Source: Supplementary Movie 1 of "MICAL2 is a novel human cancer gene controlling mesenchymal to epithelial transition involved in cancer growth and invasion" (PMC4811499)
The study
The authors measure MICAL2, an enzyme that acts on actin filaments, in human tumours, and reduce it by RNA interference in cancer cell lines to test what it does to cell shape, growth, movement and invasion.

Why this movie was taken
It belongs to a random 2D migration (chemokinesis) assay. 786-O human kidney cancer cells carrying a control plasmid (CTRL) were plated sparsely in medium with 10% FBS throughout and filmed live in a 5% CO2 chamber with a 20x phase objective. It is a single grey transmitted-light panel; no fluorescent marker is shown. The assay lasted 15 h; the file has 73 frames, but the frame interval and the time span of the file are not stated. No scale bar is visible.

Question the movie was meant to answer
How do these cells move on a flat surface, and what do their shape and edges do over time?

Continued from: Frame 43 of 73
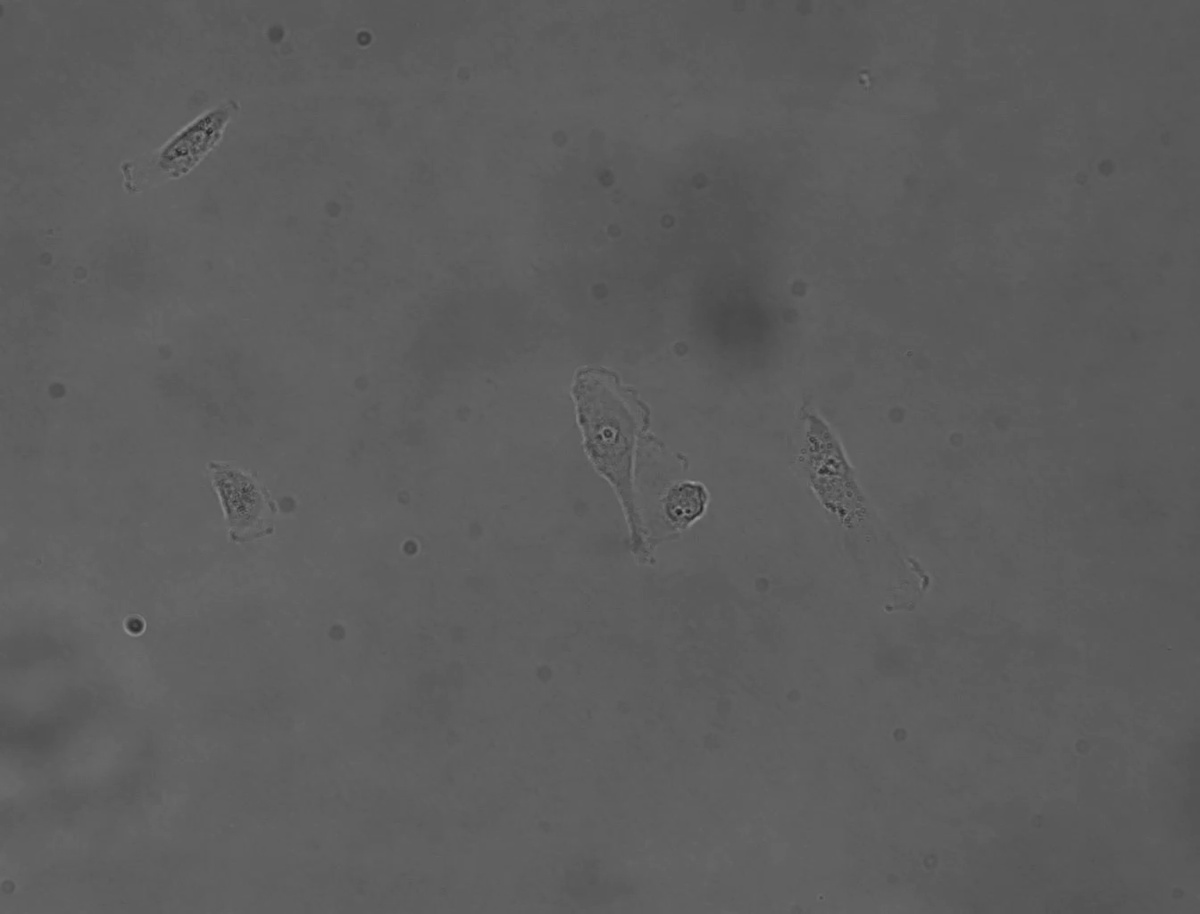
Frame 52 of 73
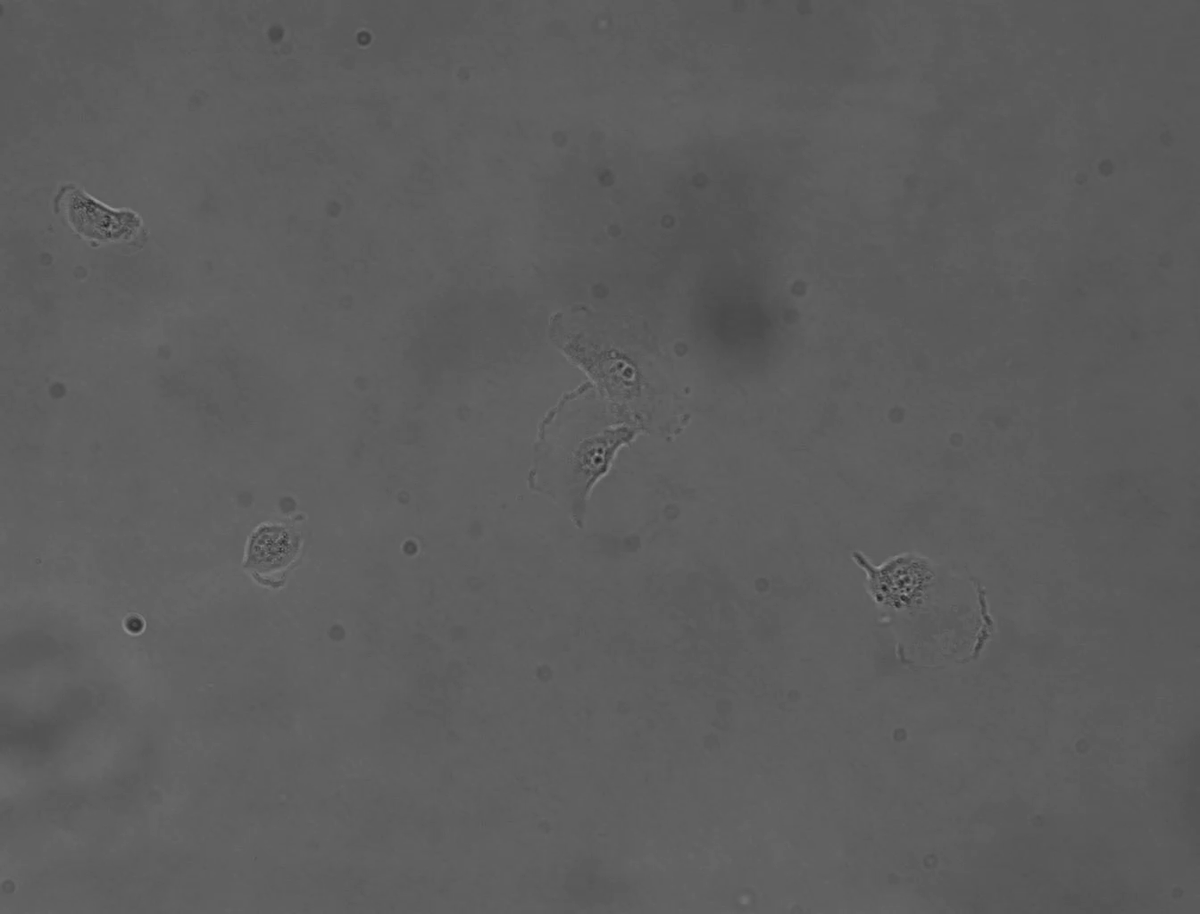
The lowest cell has pushed its lamella past the middle cell's tail instead of being repelled by it. Its compact body stretched along the tail and a lamella emerged on the far side while the tail was still in place, so the sheet almost certainly passed under or over it; the nucleus stayed on its own side and moved across, behind a widening fan, only after the tail was withdrawn. The quick respreading, with nucleoli still visible, makes the earlier compaction rear retraction, not mitotic rounding. The middle cell's tail withdrawal may have been prompted by contact, though ordinary detachment would look the same. Its arched lamella then swung round to the side opposite the lowest cell's fan. The two still touch, so any contact inhibition redirects protrusion without yet separating them.

The upper cell repeated its stretch-and-release cycle: the front advanced, the rear thinned to a tail, then the tail shortened within a frame or so to a stub and the body compacted behind a broad fan.

The upper daughter pulled in its rear, advanced, then turned its front. The lower daughter kept shifting small protrusions and moved little, so its Rac-driven polarity is probably unstable.

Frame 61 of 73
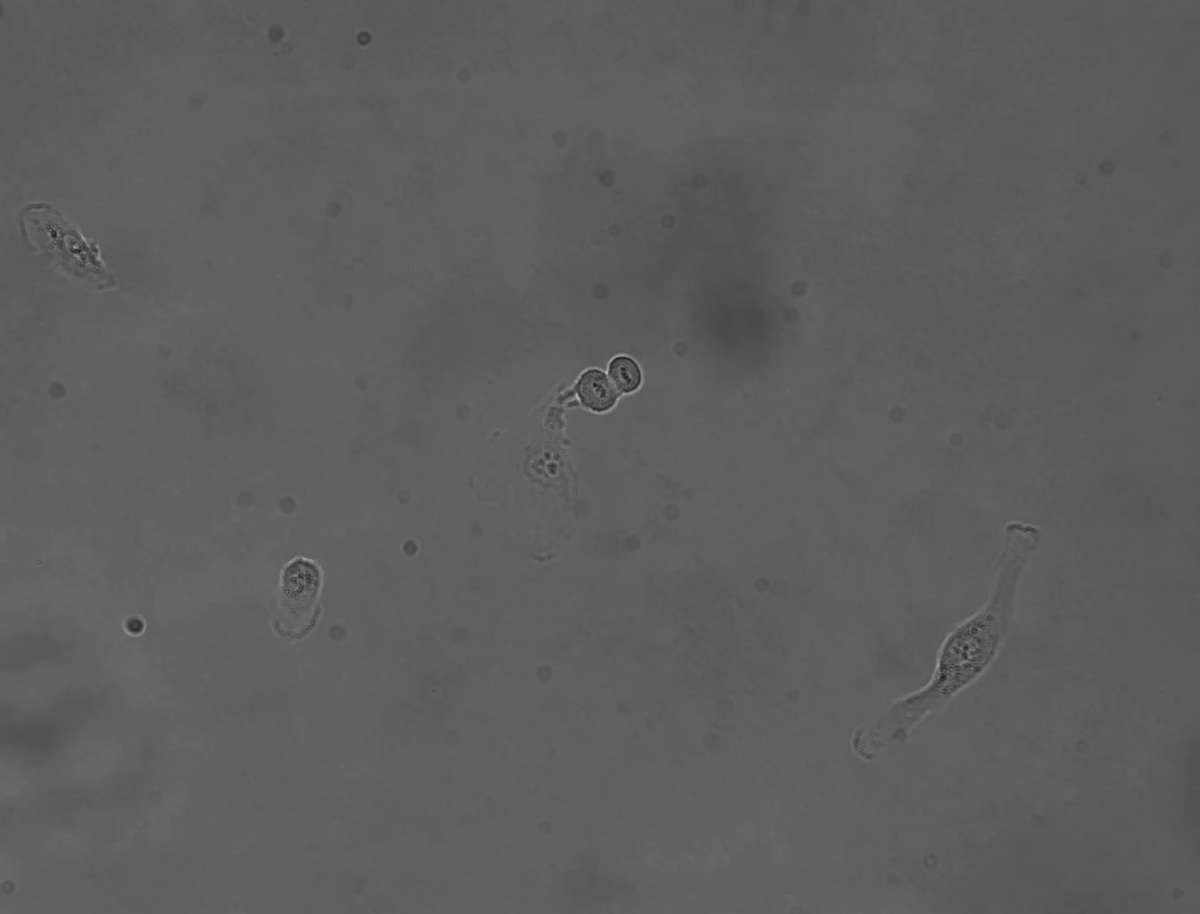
The middle cell, still touching the lowest cell, has entered mitosis and is completing cytokinesis. It was still flat, with a visible nucleolus, until it abruptly pulled in its lamella and rounded; a dark chromosome bar then stood across it, almost certainly a metaphase plate, and one frame later it had been cleaved into two refractile bodies. Each contains a short dark bar crossing the division axis, almost certainly segregated chromosomes. In mitosis generally, Cdk1 promotes adhesion loss and cortical stiffening, then a RhoA-driven actomyosin ring pinches the cell. A stalk stayed attached beside the lowest cell, probably retaining adhesion to guide respreading. This rounded, one-frame cleavage contrasts with the fourth cell, which was drawn apart over many frames while spread, so that earlier separation was not an ordinary division seen from its start.

The lowest cell's nucleus moved away behind a thin, broad lamella, leaving a narrow arm toward the mitotic cell.

The original upper cell pulled in its stub, but its fan then split into opposite protrusions, stretching it into a spindle with ruffled tips at both ends; competing fronts again erased its polarity. The earlier daughters kept elongating and turning.

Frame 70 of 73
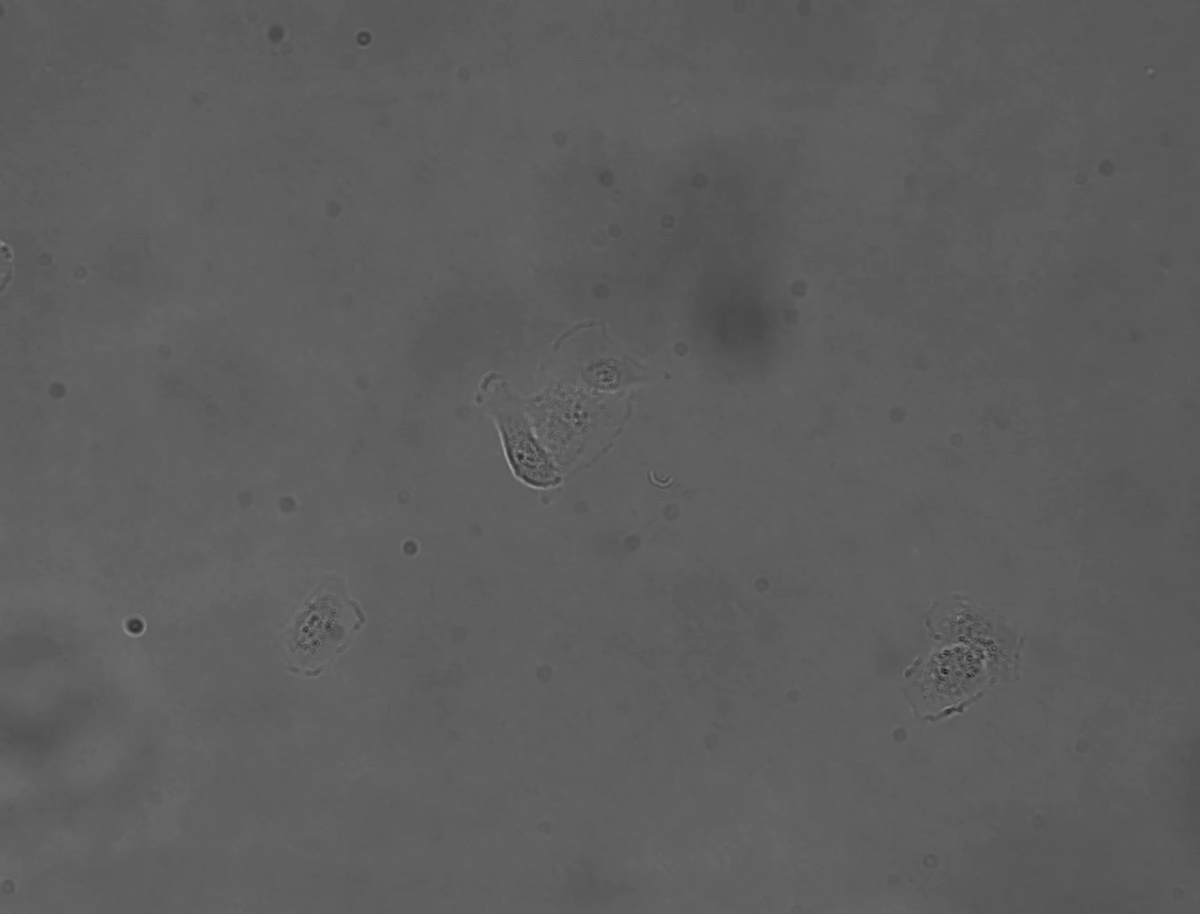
Two cells have now divided. The central division finished as two separate, re-attached daughters: the refractile bodies flattened within about a frame, then pushed out thin lamellae, and nuclei with nucleoli are visible again, so mitotic exit restored adhesion and interphase nuclei. The stalk-side daughter spread more widely; it already had the larger outline at cleavage, though retained adhesions may also help.

The spindle-shaped upper cell thinned both arms, pulled them in and became a smooth oval. One frame later it was covered in large blebs with a bright cleft across it, and in the next it was two rounded bodies pressed together inside a spreading lamella. This is almost certainly cytokinesis, although I see no clear chromosomes. Blebs probably form where cortical contraction lifts membrane off a weakened actin cortex; in other dividing cells, actin is depleted at the poles as the furrow contracts (PMC8065111). Both bodies then flattened quickly with ruffled edges.

The lowest cell's far end thinned to a tail that shortened abruptly, leaving a compact, bright-edged body with a small ruffle beside the nearer daughter. Rear release or early mitotic rounding could explain this, so it says little about contact inhibition.

The upper earlier daughter is leaving the field; its lower sister reversed its front with little net travel.

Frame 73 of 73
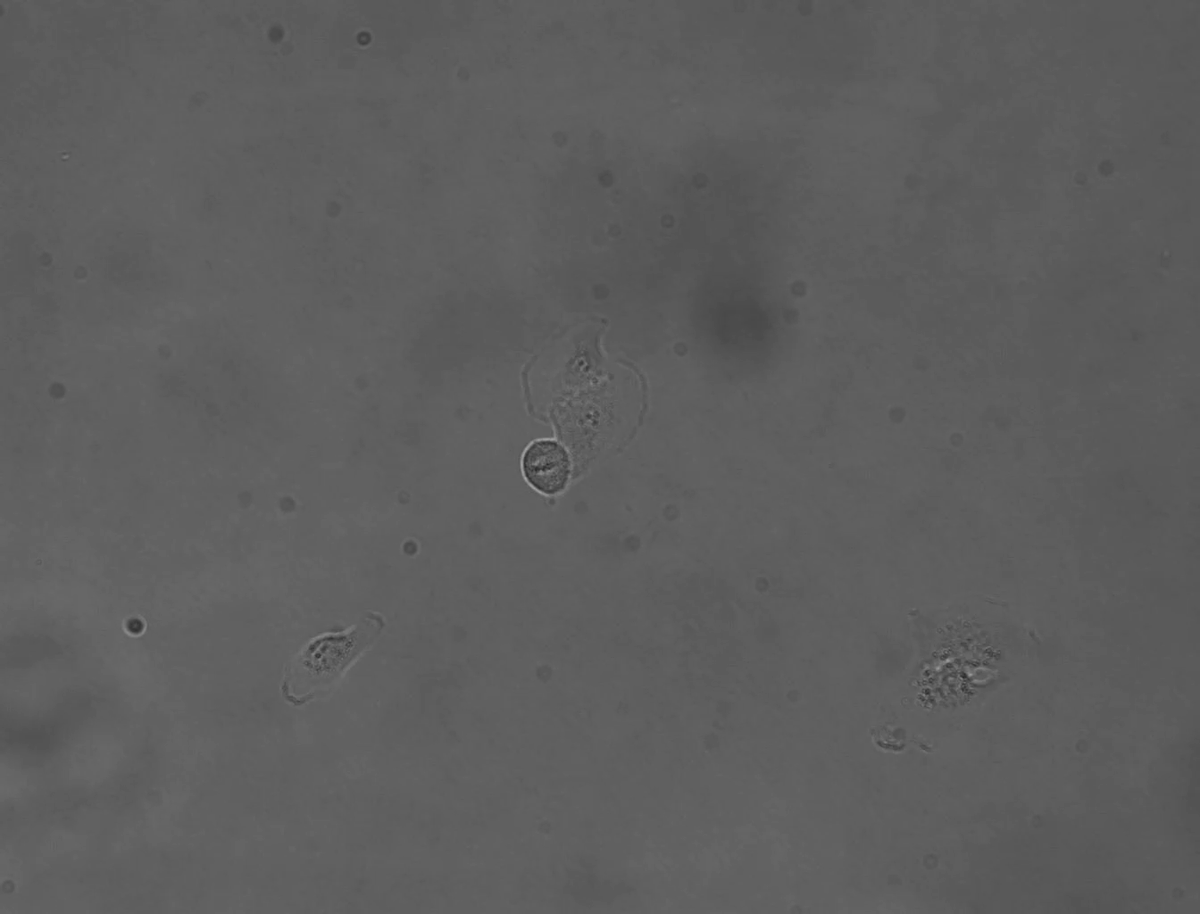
The lowest cell, which touches the recent central daughters, has itself entered mitosis. Its ruffled front collapsed within a frame to a thin arm ending in a dark knob. The body then drew this in and became a refractile sphere, where irregular dark material resolved into a central bar, almost certainly chromosomes aligned on a metaphase plate. Rounding probably combines adhesion disassembly with actomyosin cortical tension. The compaction seen beforehand was therefore probably mitotic entry, not a response to its neighbour.

The two central daughters stay in contact but now protrude on opposite sides; the outer one pulled in its pointed tail as its lamella swung round.

The upper cell's two products have flattened side by side as two granular masses. The bright boundary between them persists and has opened into a small gap at one side, as expected of sisters respreading in contact, though thin overlapping lamellae hide where each cell ends. The lower one sent out a front that ended as an isolated ruffle, perhaps joined by lamella too thin to see. The lower earlier daughter stretched into a spindle with ruffles at both ends, again without a dominant front.

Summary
These 786-O cells move by setting up a front and rear, advancing the front and periodically releasing the rear. Thin lamellae, probably driven by Rac and Arp2/3-branched actin, protrude while tails stretch, detach and recoil, probably through myosin II tension and adhesion loss. In frames 1–7, two neighbours met and then moved apart. By frame 16 the upper cell's tail had let go and its body was catching up with its front. A fourth cell landed rounded on bare substrate (frame 18), spread, and by frame 34 had been drawn apart into two cells, probably daughters of a division begun before landing. From frame 25, fronts repeatedly split, faded and rebuilt elsewhere. In frames 43–52, the lowest cell pushed its lamella past a neighbour's tail. The middle cell reached metaphase by frame 60 and was cleaved by 61; the upper cell rounded, blebbed and divided in frames 66–69; the lowest cell was in metaphase by frame 73. So all three original cells entered mitosis late in the film. If the file spans the full 15 h, one frame is about 12.5 min, but this is not stated.

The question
The movie answers the descriptive question clearly, but only for a few control cells. They crawl mesenchymally: a broad lamella leads, the nucleus follows, and a tail stretches and snaps in (frames 1–7, 16, 43, 52). The cells alternate between fans, triangles and spindles, and their edges ruffle, split and turn over within a few frames (25, 34, 61, 73). Heading persistence varies: the upper cell travelled nearly half the field's width, whereas the lower early daughter often reversed. The movie alone cannot answer what MICAL2 does, because it contains no knock-down cells, actin label or MICAL2 readout. In the companion knock-down film cells mostly stay near their starting places, but one field of each is not a test. Speeds also need the frame interval and scale, and the late shapes mix migration with division.

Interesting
1. A tail restrains the body more than the front. While the upper cell was tethered its body moved at less than half the front's pace; after release it moved about one and a half times as fast, while the front's pace hardly changed (frames 7–17). The lowest cell's nucleus also sped up along the tail axis after its tail shortened (frames 16–21). When the upper cell's long arm collapsed (frame 40), however, the body did not speed up at once. I am fairly confident of the sequence, less so of the cause. Imaging paxillin and myosin light chain, cutting tails by laser, or inhibiting ROCK would test it.

2. Contact outcomes differ. One pair separated (frames 4–16), one cell pushed its lamella past a tail before its nucleus followed (frames 44–48), and others stayed touching. Whether a front meets a front or a tail may matter; confidence is low with so few encounters, and mitotic entry confounds one. Many tracked collisions with a Rac biosensor, compared with non-contact turns, would test it.

3. Cells separated in different ways. The middle cell was cleaved while rounded, with visible chromosomes; the upper cell blebbed strongly at cleavage (frame 68); and the fourth cell was pulled apart slowly while spread (frames 26–34). The last resembles traction-driven separation of daughters that re-adhere before finishing division (PMC6702736), but a binucleate cell or a stuck pair could look the same. I am confident of the first, fairly confident of the second and unsure of the third. H2B, membrane and midbody labels would distinguish them.

